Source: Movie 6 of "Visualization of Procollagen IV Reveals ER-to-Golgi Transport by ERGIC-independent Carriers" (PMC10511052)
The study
The authors tag the α1 chain of procollagen IV with a cysteine-free GFP (cfSGFP2-col4a1), film it in living human HT-1080 sarcoma cells, which also make their own collagen IV, and knock down candidate transport factors. Ascorbic acid is added to start export from the endoplasmic reticulum (ER).

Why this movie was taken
Secretion has two steps, ER to Golgi and Golgi to cell surface. Movies 4-6 look at the second in control, shSar1 and shSLY1/SCFD1 cells; by that order this is the shSLY1/SCFD1 cell (SLY1/SCFD1 regulates membrane fusion). Green is cfSGFP2-col4a1. The text supplied does not say what the red or yellow signal is. Single panel, confocal with a wide pinhole (7.0 Airy units), one image every 4 s. The clock, apparently h:min:s, runs from 01:20:00 to 01:28:00; its zero is probably ascorbic acid addition, but this is not stated. The printed scale bar is 20 µm. A red arrow is drawn on some frames.

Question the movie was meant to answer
In a cell treated with shSLY1/SCFD1, what do collagen-containing vesicles do between the Golgi and the cell periphery?

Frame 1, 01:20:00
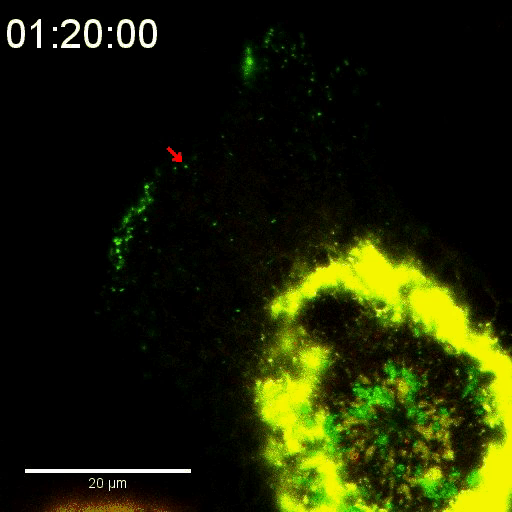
This HT-1080 cell makes collagen IV, a basement membrane protein too long for standard transport vesicles. Its α chains fold into a triple helix in the ER with the help of ascorbate-dependent prolyl hydroxylation. The procollagen then moves to the Golgi and leaves in carriers, which generally travel along microtubules to the plasma membrane. SLY1/SCFD1 works with syntaxins in membrane fusion between ER and Golgi and is reported to be needed for procollagen IV trafficking (PMC11930776), so its knockdown might be expected to restrict supply to the Golgi. The movie asks whether carriers that do form still travel outward.

At this point cfSGFP2-col4a1 is spread along the whole route. Much of it lies in a saturated perinuclear mass shared with the second, unidentified marker, probably the ER. Within the clearing this mass encloses, about 15 separate cfSGFP2-col4a1-rich clumps ring a dark centre, which suggests Golgi elements around the centrosome. The study's control and shSar1 cells instead hold this cargo in one compact juxtanuclear patch, so the Golgi here is probably dispersed. Small puncta are scattered through the thin cytoplasm, and others line up near the presumed cell margin, about 40 µm from that centre. Some procollagen has therefore probably passed the Golgi despite the shRNA, though knockdown may be incomplete. The puncta, including one at the arrow, could be carriers, endosomes or already secreted deposits.

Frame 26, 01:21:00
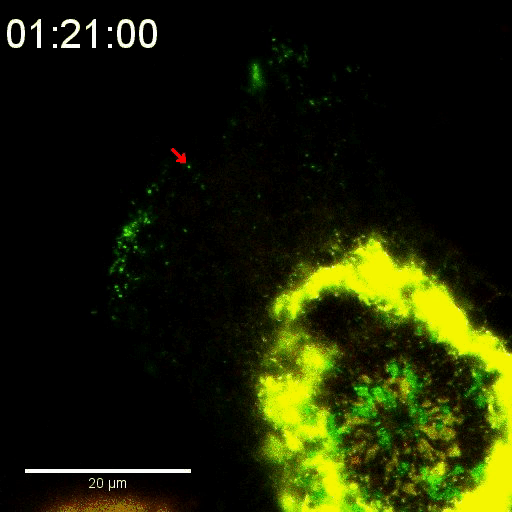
Peripheral procollagen IV divides into two behaviours here: many cfSGFP2-col4a1 puncta change position, while the arrowed one stays nearly still, shifting only about 0.4 µm in a minute, no more than the slight drift of the perinuclear mass. Microtubule motors commonly move cargo at around 1 µm/s, so this punctum is not on a sustained run. It may be a carrier tethered or docked near the membrane, an endosome at rest, or material already outside the cell.

The mobile puncta argue against a general arrest of transport. Scattered puncta in the thin cytoplasm are replaced by others at new positions, and the marginal group thins at one end as brighter material gathers a few micrometres along the edge. These may be carriers or endosomes, but no continuous Golgi-to-margin journey can be followed. The elongated patch at the far margin creeps inward by 1-2 µm, perhaps with edge retraction. The Golgi-like clumps persist, with no clear depletion or refilling.

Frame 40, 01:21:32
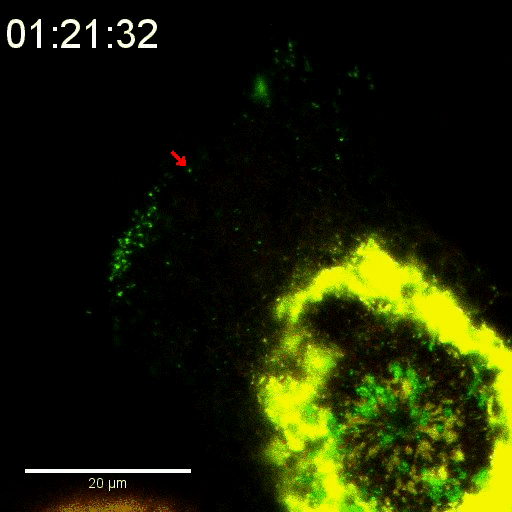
Procollagen IV at the periphery keeps moving in this SLY1/SCFD1-shRNA cell, but the visible movement still falls short of proving delivery from the Golgi. In the thin cytoplasm, cfSGFP2-col4a1 puncta vanish and new ones appear within a few 4 s frames, as expected of motor-driven carriers or endosomes, though too fast and too sparse to link into tracks. At the margin the compact cluster spreads into a looser band of separate puncta along the edge, so much of this material is still mobile, probably vesicles being redistributed rather than fixed matrix deposits.

The arrowed punctum stays confined, shifting inward about 0.5 µm in 32 s. The far-margin patch also creeps steadily inward, by about 1.5 µm, and becomes rounder. That is far slower than typical microtubule transport and fits local edge retraction.

Near the Golgi-like clumps, short elongated cfSGFP2-col4a1 elements change shape beside the perinuclear mass, possibly tubules or carriers, but none is seen leaving for the margin.

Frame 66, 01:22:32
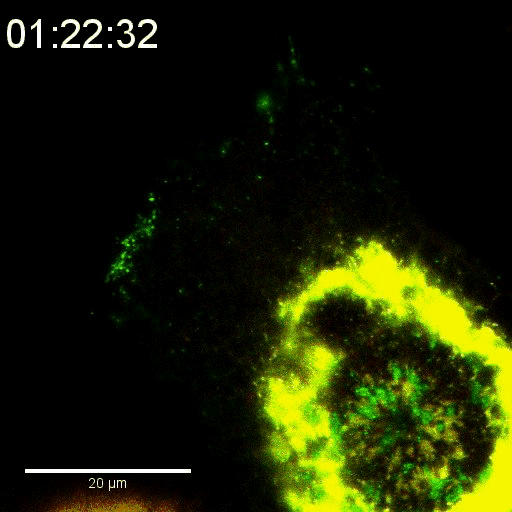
The procollagen IV punctum followed by the arrow disappears in this interval: it holds full brightness to 01:21:48 and has lost its core by 01:21:56. After nearly two minutes almost stationary near the margin, this could be a docked carrier fusing and releasing its cargo. No bright burst spreads outward, but a faint diffuse residue, about a quarter as bright, lingers there until about 01:22:04, as slow cargo dispersal or movie compression might leave. A neighbouring body beside it moves 1.8 µm along the edge from 01:21:44 to join a streak near the marginal band, so mobile cargo was present too. At this sampling a quick departure or loss of focus (less likely with the wide pinhole) remains possible; a fixed matrix deposit now seems less likely.

The marginal cfSGFP2-col4a1 puncta close up again into a narrower band, so this pool keeps rearranging without clear net loss. The far-margin patch moves another 1.7 µm inward and dims, while puncta line up in short rows on either side of it. Those rows could be retraction fibres or cargo along a cytoskeletal track.

Golgi-like clumps keep their cargo. Small puncta appear beside them, possibly budding carriers, but none can be followed to the margin.

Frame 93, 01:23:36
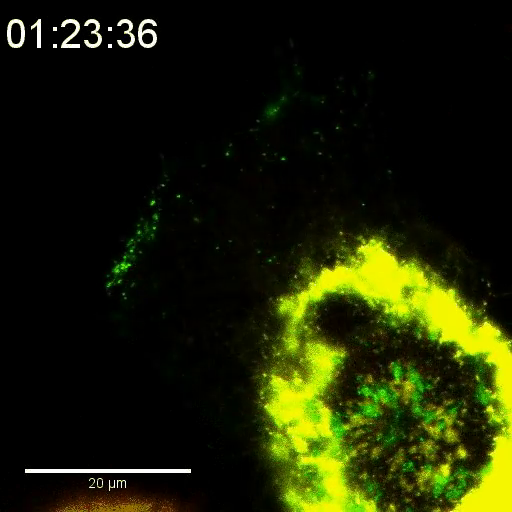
A procollagen IV punctum now runs and then stops near the margin, behaviour typical of carriers or endosomes. Just inside the marginal band it travels about 2 µm between 01:22:44 and 01:22:52 (about 0.25 µm/s), mostly along the edge rather than straight outward, then stays within a fraction of a micrometre through 01:23:36. Such a slow run and sudden arrest would fit motor-driven travel followed by tethering or docking at the cortex, as suggested for the arrowed punctum. It has not disappeared, so fusion remains untested.

The marginal pool largely keeps its cargo but narrows further: stragglers beyond its near end fade, while faint puncta extend it along the edge at the other.

The far-margin patch creeps another 1.6 µm inward in 64 s and stretches into a streak, while the row of puncta outside it largely fades. This strengthens local edge retraction as the explanation, with the outer row probably lying on a protrusion or retraction fibre.

The Golgi-like clumps hold their cargo and arrangement, so export, if it continues, is small relative to their content or balanced by supply.

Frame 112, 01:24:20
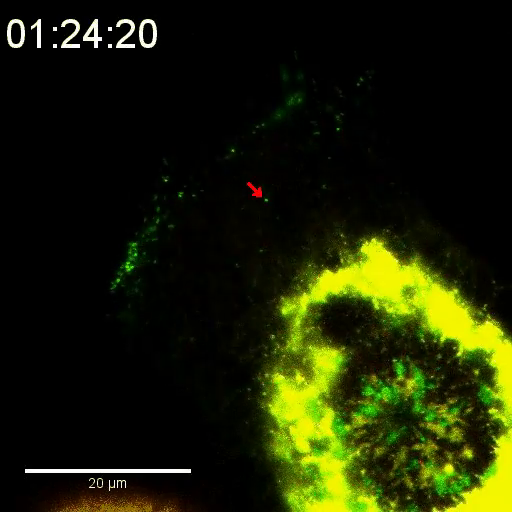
The thin cytoplasm still carries individual procollagen IV bodies between the Golgi region and the margin. The newly arrowed cfSGFP2-col4a1 punctum first becomes distinct at 01:24:16, about 11 µm beyond the perinuclear mass, and by 01:24:20 has brightened and shifted about 0.7 µm, a little farther from the mass. It could be a post-Golgi carrier in transit or an endosome. Its origin is unseen, and one small step does not yet show outward delivery.

The punctum paused just inside the marginal band moves only about 0.4 µm in 44 s and now has close neighbours, again consistent with tethering. The band's upper part dims while a compact cluster stays bright farther along the edge, so its cargo may be partly redistributing or leaving.

The far-margin patch no longer simply creeps inward. Its signal fades at the inner end of the streak and strengthens about 3 µm away at the outer end. Local edge retraction alone now looks insufficient; mobile cargo or a reshaping membrane fold may contribute.

The Golgi-like clumps show no clear loss.

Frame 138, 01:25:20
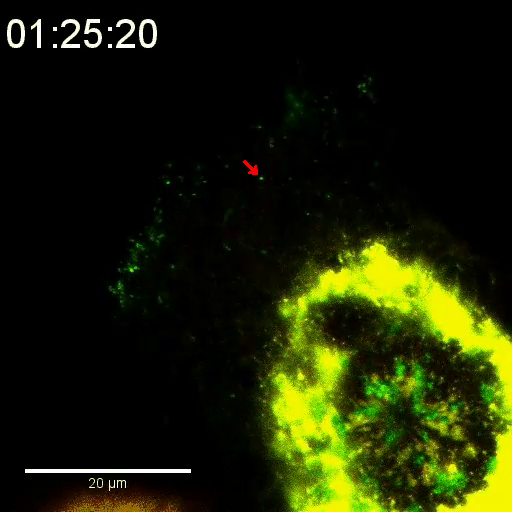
The arrowed procollagen IV punctum makes a short outward run and then stops, giving the first direct hint of carrier-like delivery in this SLY1/SCFD1-shRNA cell. Between 01:24:20 and 01:24:24 it appears to move about 2.4 µm away from the Golgi region (roughly 0.6 µm/s), slows over the next image, then holds its place through 01:25:20. A brisk run followed by arrest suits kinesin-driven travel along a microtubule, then tethering or docking. It stops several micrometres inside the presumed margin, so if docked it is probably on the flat plasma membrane there. It keeps its cargo, so no fusion is seen. With its origin unseen, a pausing endosome remains possible, as does a mistaken identity across the jump.

At the margin, the compact cfSGFP2-col4a1 cluster loosens and dims, while the far-margin streak fades to a diffuse patch. Neither the Golgi-like clumps nor the parked punctum dims, so general bleaching is an unlikely cause; dispersal, secretion or a local change of focus could contribute. The clumps remain loaded, so any export stays small beside their content or is balanced by supply.

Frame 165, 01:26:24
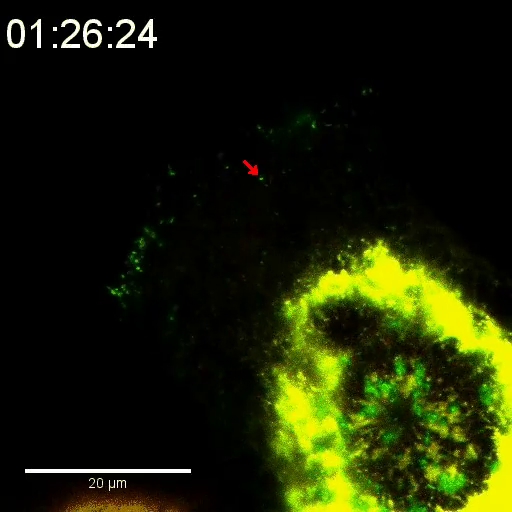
The arrowed procollagen IV punctum remains parked, with no resolvable displacement in 64 s, so it has now held its place for almost two minutes after its apparent outward run. The first arrowed punctum waited about as long before disappearing. Such dwell would fit carriers tethered at the membrane before fusion, but this one still holds cargo at undiminished brightness, and a resting endosome is not excluded.

Elsewhere in the thin cytoplasm, puncta change places but their number does not clearly change. The marginal cfSGFP2-col4a1 closes into a narrow string along the edge while its total signal falls by roughly a seventh. The margin is therefore losing cargo overall rather than gathering it. Secretion, movement inward or a local focus change could cause this; general bleaching fits poorly, since the Golgi-like clumps do not dim.

The far-margin patch resumes its inward creep, by about 2 µm, with distinct puncta at its inner side; the small outermost cluster loses puncta and shifts inward less. Local edge retraction again seems likely, alongside mobile cargo.

The Golgi-like clumps stay loaded and fixed around the presumed centrosome, with no visible export wave.

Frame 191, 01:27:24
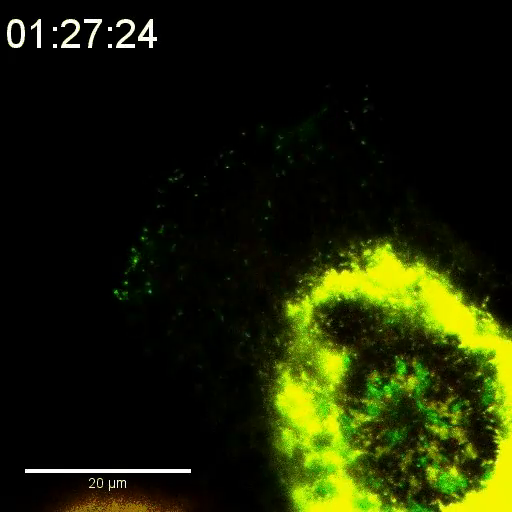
The second arrowed procollagen IV punctum now disappears, repeating the first one's sequence of a long dwell and then loss. It is still bright at 01:26:28, about a third as bright at 01:26:36, and only a diffuse trace from 01:26:40, about two minutes after its apparent outward run stopped. The trace lingers until about 01:27:00. Sites left by running puncta clear within one image, so both arrowed puncta probably faded in place rather than moved off. That strengthens the case for carriers that tether at the plasma membrane, then fuse and release cargo, although no outward-spreading burst is seen and movie compression or a slow loss of focus could leave a similar trace.

Puncta keep turning over in the thin cytoplasm, including a short row between the perinuclear mass and the vacated site, possibly cargo sharing a microtubule. Their number stays roughly steady, so there is no sign of a vesicle shortage.

The marginal band loosens, with puncta lying inside its outer row, and the far-margin patch fades to a faint streak as separate puncta spread around it. This favours dispersing mobile cargo over retraction alone. The Golgi-like clumps remain loaded, and no carrier is traced from them to the margin.

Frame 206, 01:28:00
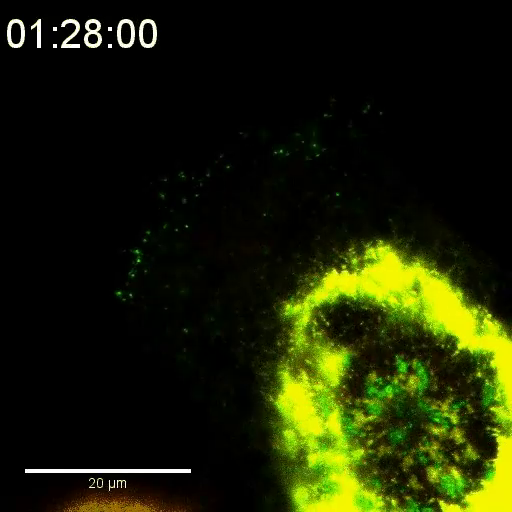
A procollagen IV punctum now travels outward over several successive images, the clearest carrier-like run so far in this SLY1/SCFD1-shRNA cell. It is distinct about 3 µm outside the perinuclear mass at 01:27:44, then moves about 5 µm away by 01:28:00. It covers about 2.6 µm in the first 4 s (roughly 0.65 µm/s) before slowing. Such a run suits kinesin-driven transport along a microtubule, with slowing before a pause, although its exit from the Golgi is unseen, so a recycling endosome remains possible.

The short row of puncta nearby largely disappears. Along the margin, cargo again forms a narrow row, and the far-margin streak resolves into separate puncta, which supports mobile vesicles there.

The Golgi-like clumps stay loaded. Knockdown therefore has not abolished peripheral motility or probable outward transport in this cell, but no complete Golgi-to-margin journey is traced, and any reduction in rate needs comparison with control cells.

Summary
HT-1080 cells fold procollagen IV in the ER, pass it through the Golgi and export it in carriers that generally follow microtubules. Throughout this movie cfSGFP2-col4a1 fills a probable ER mass, Golgi-like clumps around a presumed centrosome, and peripheral puncta. The clumps show no depletion.

Procollagen puncta pause, run and disappear. One stays nearly still near the margin from 01:20:00 and is lost between 01:21:48 and 01:21:56. Another runs about 2 µm, mostly along the edge, at 01:22:44-01:22:52 and stops. A third appears to move about 2.4 µm outward at 01:24:20-01:24:24, parks for about two minutes and loses its core between 01:26:28 and 01:26:40. A fourth moves about 5 µm outward at 01:27:44-01:28:00.

The marginal pool repeatedly loosens and tightens, and from about 01:23:40 it steadily fades, ending at roughly half its starting signal. The Golgi-like clumps do not dim, so general bleaching is an unlikely cause; secretion, dispersal or local focus could contribute. The far margin retreats while its bright patch breaks into puncta.

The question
The movie answers partly. In this shSLY1/SCFD1 cell, collagen-containing puncta remain mobile, and some probably travel outward, stop and vanish as docked, fusing carriers would. The best evidence is the arrowed run at 01:24:20-01:24:24, its dwell and its fading at 01:26:28-01:26:40, and the multi-image run at 01:27:44-01:28:00. The control and shSar1 movies also show peripheral puncta whose total signal falls by about half or more while the Golgi stays bright, so the peripheral decline here is not peculiar to this knockdown.

No punctum is followed from Golgi to margin, no cargo burst proves fusion, and resting or recycling endosomes remain possible. The post-Golgi step is therefore not visibly abolished here. Whether it is slower or rarer cannot be judged from one cell per condition without tracked rates, a knockdown measurement or an ER-to-Golgi assay.

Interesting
1. Two arrowed puncta each stayed put for about two minutes, then faded in place, leaving a faint diffuse trace for 10-20 s that puncta moving away did not leave. Tethering may be a slow step before fusion. Confidence is low to moderate, with only two cases and a compressed movie. Fast TIRF imaging with a pH-sensitive tag on collagen, plus exocyst or SNARE knockdown, would separate fusion from departure.

2. On the far side, the outer limit of puncta moves inward by roughly 8-9 µm over the movie, while the perinuclear mass shifts only about 1-2.5 µm. The edge may be retracting and carrying its vesicles with it. Confidence is moderate for the movement but low for the cause, because mobile cargo contributes. A membrane label and actin or microtubule markers would test this.

3. The cargo-rich Golgi-like signal is split into about 15 clumps spread over a radius of about 7 µm, whereas the control and shSar1 cells each hold a similar total area in one patch of about 3-4 µm. Losing SLY1/SCFD1, a fusion regulator in ER-Golgi traffic, may scatter the Golgi into elements that still accept and release collagen. Confidence is high for the difference between these three cells but low for the cause, with one cell each. Golgi and centrosome markers in many cells, with rescue by shRNA-resistant SLY1, would test it.

